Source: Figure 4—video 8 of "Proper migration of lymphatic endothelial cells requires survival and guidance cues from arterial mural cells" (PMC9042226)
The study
The authors use live imaging, cell ablation and inhibitors in zebrafish embryos to ask which cells and signals influence lymphatic endothelial cells (LECs) as they leave the horizontal myoseptum, in the middle of the trunk, and build the trunk lymphatic network.

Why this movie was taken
It is the drug-treated trunk overview, with a zoomed-in companion movie and untreated controls in E3 water filmed separately. The embryo is Tg(fli1a:lifeact-EGFP);Tg(kdrl:mCherry), in 20 µM AMD3100, an inhibitor of the chemokine receptor Cxcr4, added at 51 hours post fertilization. Lifeact-EGFP labels F-actin in endothelial cells, including LECs; kdrl:mCherry labels blood vessels but not lymphatics. The frames carry no colour key: magenta is probably kdrl:mCherry and the inverted grey/black probably lifeact-EGFP. Single panel of confocal stack images. The printed clock runs from 00:36:51 to 12:53:51 (read as h:min:s), about 21 min between distinct frames; its zero point is not stated. Scale bar 100 µm.

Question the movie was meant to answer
How do LECs and their protrusions behave over time when Cxcr4 is inhibited?

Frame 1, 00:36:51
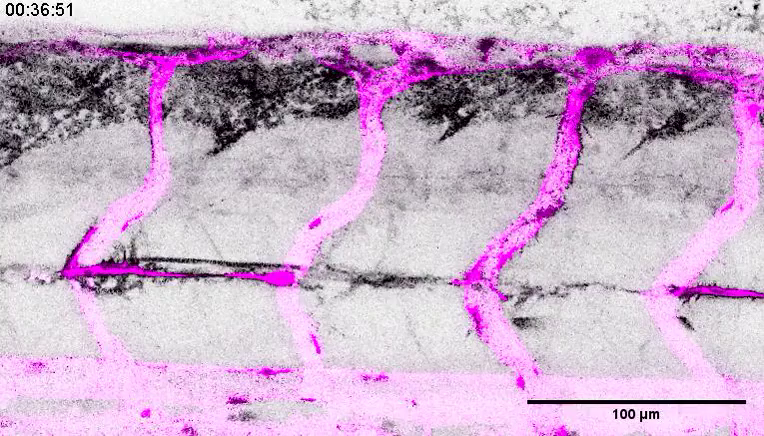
This is the trunk of an embryo just over two days old, where a lymphatic network is being laid over a working blood circulation. kdrl:mCherry marks four intersegmental vessels, which rise from the large axial vessel below to the dorsal longitudinal vessel. They cross the horizontal myoseptum, where LECs that sprouted earlier from the cardinal vein pause. In normal embryos, LECs leave this site mainly along arterial intersegmental vessels, some dorsally and others ventrally toward the future thoracic duct. From other work, Cxcl12/Cxcr4 signalling controls this departure [PMC11457512]. AMD3100 blocks the receptor, testing whether LECs can still extend protrusions, choose a vessel and depart.

The best LEC candidates are the actin-lined, mCherry-carrying cells: one runs along the myoseptum from the first vessel to the second, another hugs the first vessel just dorsal to the myoseptum, and a third ends at the last vessel. They probably still hold mCherry inherited from the vein. The separately filmed E3 embryo has similar actin-rich, mCherry-carrying cells at the same site, and myoseptal strands in the companion lyve1b embryos are lyve1b-positive. Blood endothelium is not excluded. Fainter kdrl-negative strands also lie along the myoseptum, but comparable faint lines there stay unmoved in the E3 embryo, so these may not be LECs. Short upright spikes near the first vessel look like filopodia, so protrusion has not been abolished. No candidate spans the dorsal half; the mottled dorsal signal is probably largely pigment or skin autofluorescence.

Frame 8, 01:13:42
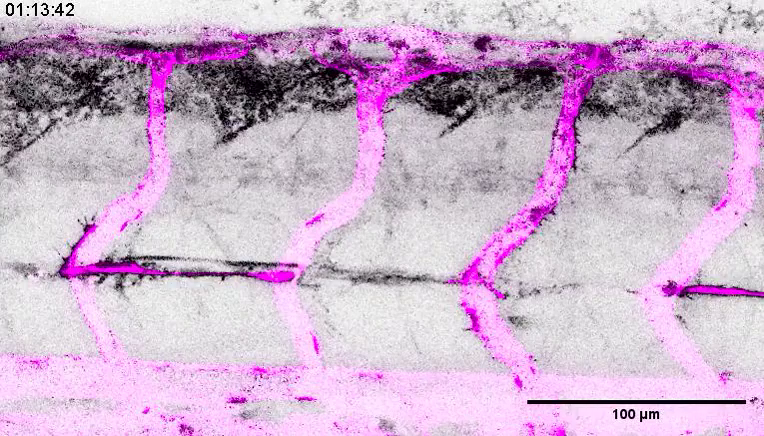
The endothelial cells at the myoseptum are still probing their surroundings under AMD3100, but none has visibly departed in these 37 minutes. Beside the first intersegmental vessel, the upright spikes seen earlier have gone, while fine actin-rich spikes now fan from the dorsal tip and the bend of the cell hugging that vessel. That tip has not clearly advanced, still lying about 25 µm from the cell's foot. Short branches also persist just ventral to it. This is probably filopodial turnover: actin bundles assemble and collapse within minutes, so actin dynamics do not appear to need Cxcr4 here. The spiky cell is strongly kdrl-positive, so blood endothelium remains possible, but its place on the vessel at the myoseptum fits a vein-derived LEC with leftover mCherry.

The fainter kdrl-negative strands keep their positions, with the one between the second and third vessels still spanning the gap. The small ventral profile by the last vessel has almost disappeared and the one by the third has faded, so neither looks like a growing ventral extension. Too little time has passed to call this a migration block.

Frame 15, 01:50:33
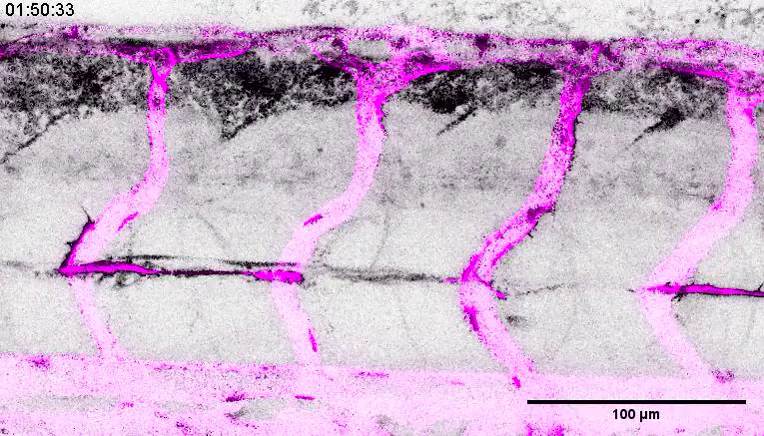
The candidate LECs keep remodelling locally under AMD3100, but none has visibly left the myoseptum. On the first intersegmental vessel, the spiky cell has replaced its fan of short dorsal filopodia with fewer spikes, one reaching roughly 9 µm, while its body has barely advanced. Probably most filopodia collapsed and one was stabilised by adhesion or bundled actin, so extending a protrusion is separable from moving the cell.

Along the myoseptum, the mCherry-carrying strand at the last vessel now tapers across that vessel instead of ending in a rounded tip. The strand reaching the second vessel ends in an mCherry-rich bulb with little actin; the bulb has stretched about 5 µm farther and its smooth outline has become lumpy. These ends are probably elongating along the myoseptum, although changing shape in place would look similar. The faint kdrl-negative strands hold their positions, and the faint profile ventral to the myoseptum by the third vessel persists without lengthening. A longer record is needed to separate pausing from a block.

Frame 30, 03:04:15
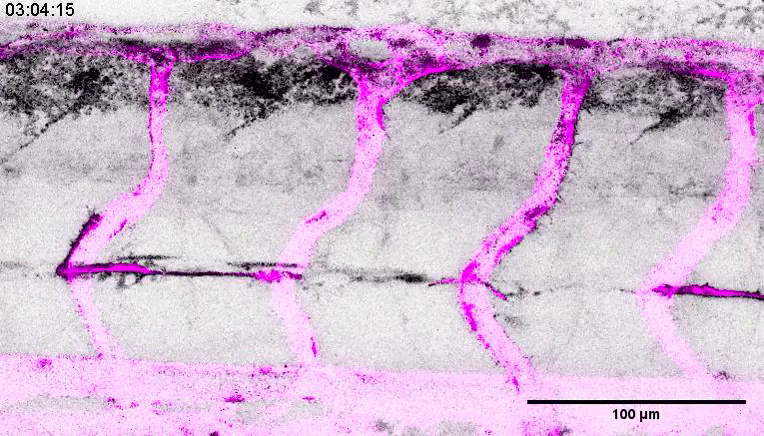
The candidate LECs are still reshaping without leaving the myoseptum under AMD3100. The cell on the first vessel lost its long filopodium within about 37 minutes and now carries only short spikes, so the stabilisation I suggested did not last. Its dorsal end has thickened and crept roughly 5 µm up the vessel, so slow advance continues after that filopodium has gone.

Where the horizontal strand crosses the second vessel, its mCherry-rich, actin-poor end has pinched into separate lobes, an early sign that this end is breaking up rather than growing. At the last vessel, the tapered strand has retracted, so my earlier reading of steady elongation was wrong; its tip was exploring reversibly.

The faint kdrl-negative strand between the second and third vessels, previously diffuse, now has a denser segment nearer the third vessel, and the upper one between the first two vessels has thinned into two segments. These could be cells drawing together or pulling apart, but local loss and gain of signal within stationary material would look the same, and neither strand sends a sprout up or down a vessel.

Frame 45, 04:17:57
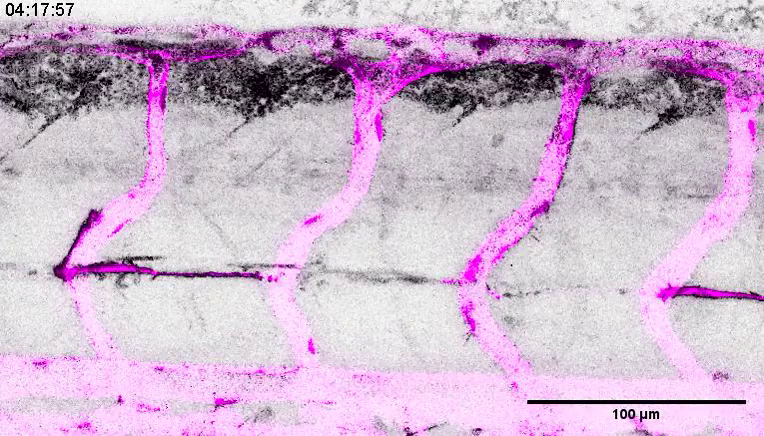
The mCherry-carrying cells along the myoseptum are losing their ends at the intersegmental vessels. The end at the last vessel rounded up first. At the second vessel, the mCherry-rich end broke into spots where it lay, leaving the strand about 18 µm short of its former reach, while the actin-lined process behind it kept its position. The short process beyond the third vessel fragmented last. At the second vessel, shedding or pruning of an actin-poor end probably explains this better than contraction of the whole process; breakdown of a separate small cell would look similar. Whether lost Cxcr4 signalling contributes cannot be judged from this embryo alone, since such tips also probe reversibly.

No candidate LEC has visibly left the myoseptum. The cell on the first vessel keeps short spikes and has gained only one or two micrometres: it still probes but barely migrates. The dense segment of the faint kdrl-negative strand between the second and third vessels has dimmed where it stood, so a cell-body shift is unlikely. The faint profile ventral to the myoseptum at the third vessel has almost vanished, so it did not become a ventral sprout.

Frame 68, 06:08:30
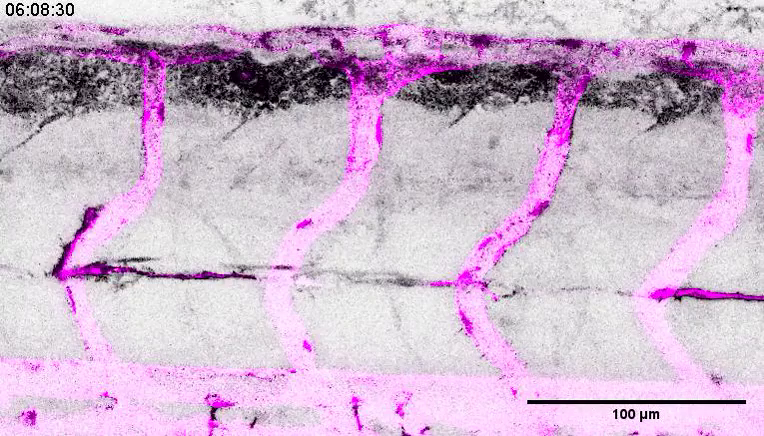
The candidate LECs still have not visibly left the myoseptum, about five and a half hours into the record, although the one on the first vessel is creeping. Its front gained roughly 4 µm in this interval, ending in a broadened, spiky tip, while its foot stayed at the myoseptum. Slow departure therefore describes it better than complete arrest, and only untreated embryos can tie that to Cxcr4.

Beside the first vessel, the thick mCherry-filled part of the horizontal strand shortened step by step and lost mCherry, while an actin-rich process still runs toward the second vessel; cytoplasm probably drew back as actin held the extension. The last spots beyond its tip have gone, completing the loss of that end. At the last vessel, the rounded end grew spikes and spread slightly across the wall, so its earlier retraction was not permanent.

A kdrl- and actin-positive profile, roughly 10 µm long, newly lies just ventral to the myoseptum on the first vessel. It may be a short ventral extension, or a vessel-wall cell whose actin has increased. The faint kdrl-negative strands stay in place, with no sprout climbing or descending a vessel from either.

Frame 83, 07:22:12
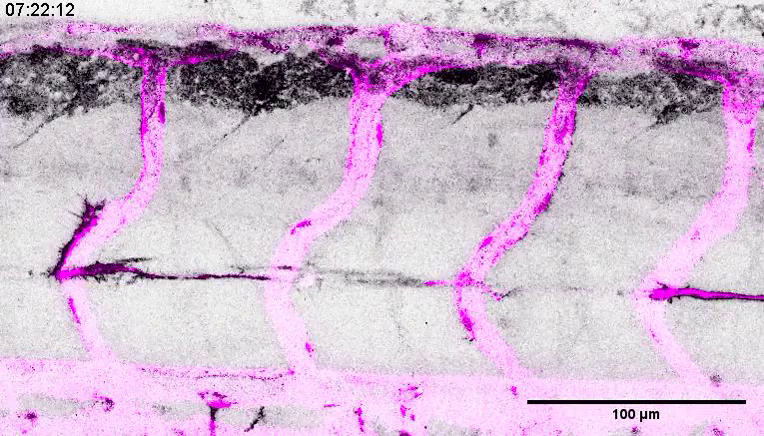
The candidate LECs are pushing out protrusions again under AMD3100, while none has fully left the myoseptum. Beside the first intersegmental vessel, the strand's thin actin-rich process advanced in steps by about 7 µm and now meets the second vessel. Actin assembly at its tip probably outpaced retraction, so a fresh actin-lined front is replacing the mCherry-rich end that fragmented there. On the first vessel, single filopodia appeared at the cell's dorsal tip and flank, then the tip spread into a fan of spikes. Its front advanced only about 2 µm in this interval, making roughly 14 µm since the record began: probing accompanies slow, uneven progress.

The faint kdrl-negative strands hold their positions without a visible vertical sprout; because they have changed so little, they say little about how LECs respond. On the first vessel, the ventral profile shifted about 5 µm down, then stayed within the vessel outline with little surrounding actin, so a vessel-wall cell now seems likelier than a ventral extension.

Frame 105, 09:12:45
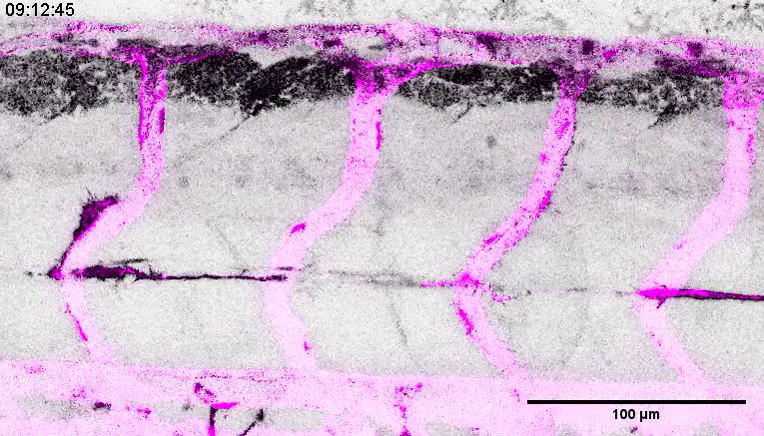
The candidate LEC on the first intersegmental vessel has begun to redistribute its body dorsally under AMD3100. Its tip broadened into a spiky front that spread roughly 6–7 µm along the vessel, almost all before 08:36, while the part near the myoseptum thinned to a tether. Actin-driven spreading at the front, with the rear emptying or contracting, would give this shape. This is its fastest advance so far, though the rear still appears anchored. At its foot, the bright kdrl junction with the horizontal strand has opened into a small gap, so two cells may be separating or a cytoplasmic bridge may have thinned.

The horizontal process has grown about 8 µm farther across the second vessel, and the strand at the last vessel again tapers across it. By contrast, the faint kdrl-negative strand between the second and third vessels has become thinner and fainter, from reduced actin, stretching or bleaching, with no vertical sprout. Protrusion and partial advance thus continue with Cxcr4 inhibited, but no candidate has detached from the myoseptum.

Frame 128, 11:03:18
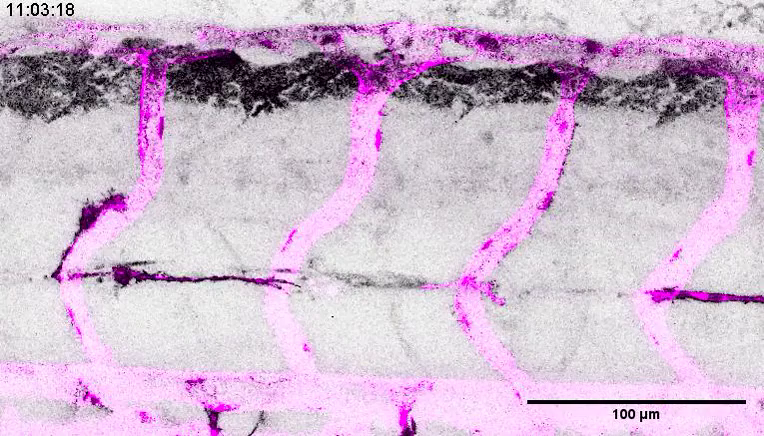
The candidate LECs keep shifting their mass under AMD3100, while no complete sprout leaves the myoseptum. In the horizontal strand beside the first intersegmental vessel, the broad body drew its rear in by about 13 µm and its centre moved about 9 µm toward the second vessel, leaving a thin process behind. Its front meanwhile forked and reached about 6 µm farther over that vessel. Rear contraction with a front still anchored would do this, moving the cell along the myoseptum rather than up or down a vessel. The cell on the first vessel spread only 2–3 µm farther, still tethered.

At the last vessel, the strand retracted roughly 10 µm and swelled into a spindle-shaped body, then thinned and re-extended within 37 minutes. This may be transient rounding, possibly around division, but no chromosome marker confirms it and separate daughters cannot be made out.

The faint kdrl-negative strand between the second and third vessels has broadened and regained some signal, so its earlier fading was probably not bleaching alone; actin change or a shift in depth could explain the recovery.

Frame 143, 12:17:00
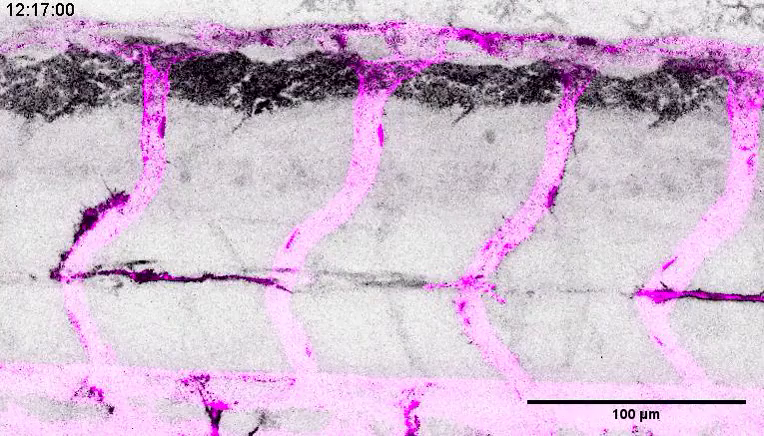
The candidate LECs are still travelling and reaching along the myoseptum under AMD3100, but none has left it completely more than eleven hours into the record. In the horizontal strand, the body moved roughly 8 µm nearer the second vessel and lengthened, so it probably flowed forward into a process already anchored ahead. Its forked front first persisted, then resolved to one tip that drew back a few micrometres, as if one branch lost adhesion. The strand at the last vessel stretched several micrometres across the wall, extending again after its earlier rounding; its continuous actin outline would not separate one elongated cell from two daughters, so division stays possible but unproven.

On the first vessel, the climbing cell put out a filopodium of roughly 10 µm, but its front gained only about 1 µm. Its rear tether became thin and beaded, perhaps nearing release, though the foot remains at the myoseptum.

The faint kdrl-negative strand between the second and third vessels flattened slightly without a vertical sprout. General motility therefore survives the drug, while progress along the vessel has nearly stopped; attributing that to Cxcr4 still needs untreated embryos.

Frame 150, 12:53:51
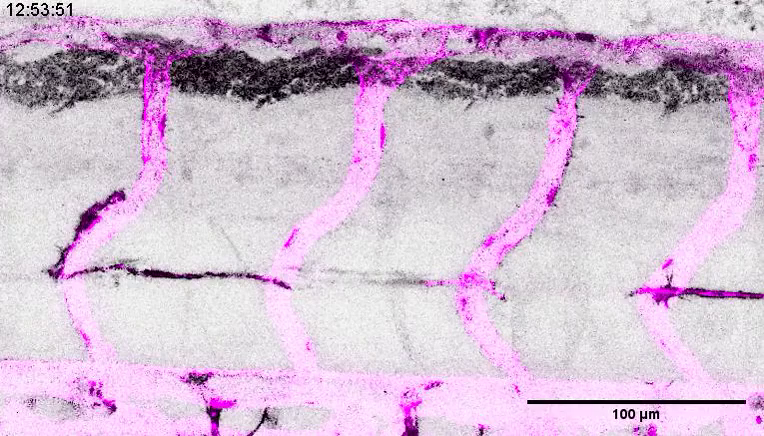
The candidate LECs keep redistributing and probing under AMD3100, but none has completely left the myoseptum by the end of the record. In the horizontal strand, the body flattened and shifted roughly 6 µm nearer the second intersegmental vessel while its tip stayed put, as if cytoplasm were flowing into an anchored process. At the last vessel, the strand thickened where it crosses the wall and grew short spikes both dorsally and ventrally.

On the first vessel, the climbing cell lost its long filopodium, and its front became blunter without advancing. It ends about 23 µm farther up the vessel than it began. Its beaded tether has filled into a continuous, spiky process still rooted at the myoseptum, so my suggestion that it was nearing release now looks wrong.

Both faint kdrl-negative strands are fainter, probably from signal loss, thinning or a change in depth, with no vertical sprout. Cxcr4 inhibition thus coincides with abundant protrusion but short, incomplete travel. In the separately filmed E3 embryo, a similar actin-rich cell reached the dorsal vessel, which fits a need for Cxcr4, but one embryo of each cannot establish cause.

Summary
In the trunk, LECs that sprouted from the cardinal vein pause at the horizontal myoseptum, then normally move up or down along arterial intersegmental vessels. Other work shows that Cxcl12/Cxcr4 signalling controls this departure [PMC11457512]. With Cxcr4 inhibited, endothelial cells here kept remodelling actin throughout, but no cell visibly detached and left.

The best LEC candidates are the spiky, actin-rich cells that carry mCherry, probably inherited from the vein. The cell on the first vessel moved its front about 23 µm dorsally, more than half of it before 07:22, with a faster spread from 07:22 to 08:36 and little after 11:03; its rear stayed at the myoseptum. The horizontal strand's mCherry-rich, actin-poor end broke up in place at the second vessel between about 02:30 and 06:00, and a new actin-lined tip reached that vessel by 07:22. From 09:12 to 12:53, the strand's body moved about 23 µm along the myoseptum into the process ahead of it. The strand at the last vessel repeatedly retracted, rounded and re-extended.

The fainter kdrl-negative strands faded and reshaped without travelling. Similar faint lines stay still in the E3 embryo, so their stillness does not show LEC arrest.

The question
Largely answered for behaviour, not for cause. Under AMD3100, candidate LECs still extend and retract filopodia and longer processes, but protrusion yields little net travel along an intersegmental vessel. Comparing 00:36:51 with 12:53:51 shows them still rooted at the myoseptum, with no visible LEC descending from it. 03:04:15 and 06:08:30 show slow creeping, and 09:12:45 shows the largest dorsal spread. In the separately filmed E3 embryo, a similar cell's front started about 55 µm from the myoseptum, paused for some 3.5 hours, then moved about 60 µm in five hours to the dorsal vessel. In another AMD3100 embryo (fli1a/lyve1b), some LECs reached the dorsal trunk by about 13 hours while horizontal strands persisted. Inhibition therefore accompanies slow or partial departure rather than an absolute block or loss of protrusion. LEC identity here is inferred, the E3 cell started farther up its vessel, and these are single embryos, so off-target effects and normal variation remain possible.

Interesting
1. The strand between the first two vessels changes from mCherry-dominated (00:36:51) to lifeact-dominated (12:53:51). Its bright mCherry falls by well over half, while intersegmental-vessel mCherry falls by only about a quarter, so bleaching alone is unlikely. Cells on the E3 first vessel also become less mCherry-rich as they climb. These cells may be LECs losing inherited mCherry; rising actin signal and the lost mCherry-rich end also contribute. Moderate confidence. Test with a prox1a or lyve1b reporter and separate-channel measurements.

2. The strand's body moves along the myoseptum while its tip stays near the second vessel, and the climbing cell spreads forward without releasing its rear. In the E3 embryo the climbing cells also remain joined to the myoseptum, so failure to release the rear may not be a drug effect; the clearer difference is how far the front travels. Cxcr4 may help turn protrusion into sustained front advance. The uncoupling is fairly clear; the Cxcr4 link is speculative. Test with nuclear and myosin reporters, with and without drug, in many embryos.

3. Actin-rich profiles, several also kdrl-positive, appear within the axial-vessel region ventral to the myoseptum from about 04:18, are clear by 06:08:30 and persist. They may be new vessel sprouts or connections, or structures moving into the imaged depth. A thinner vertical profile also appears there in the E3 embryo, so they are not clearly a drug effect. Low confidence. Test with deeper stacks and flow imaging.

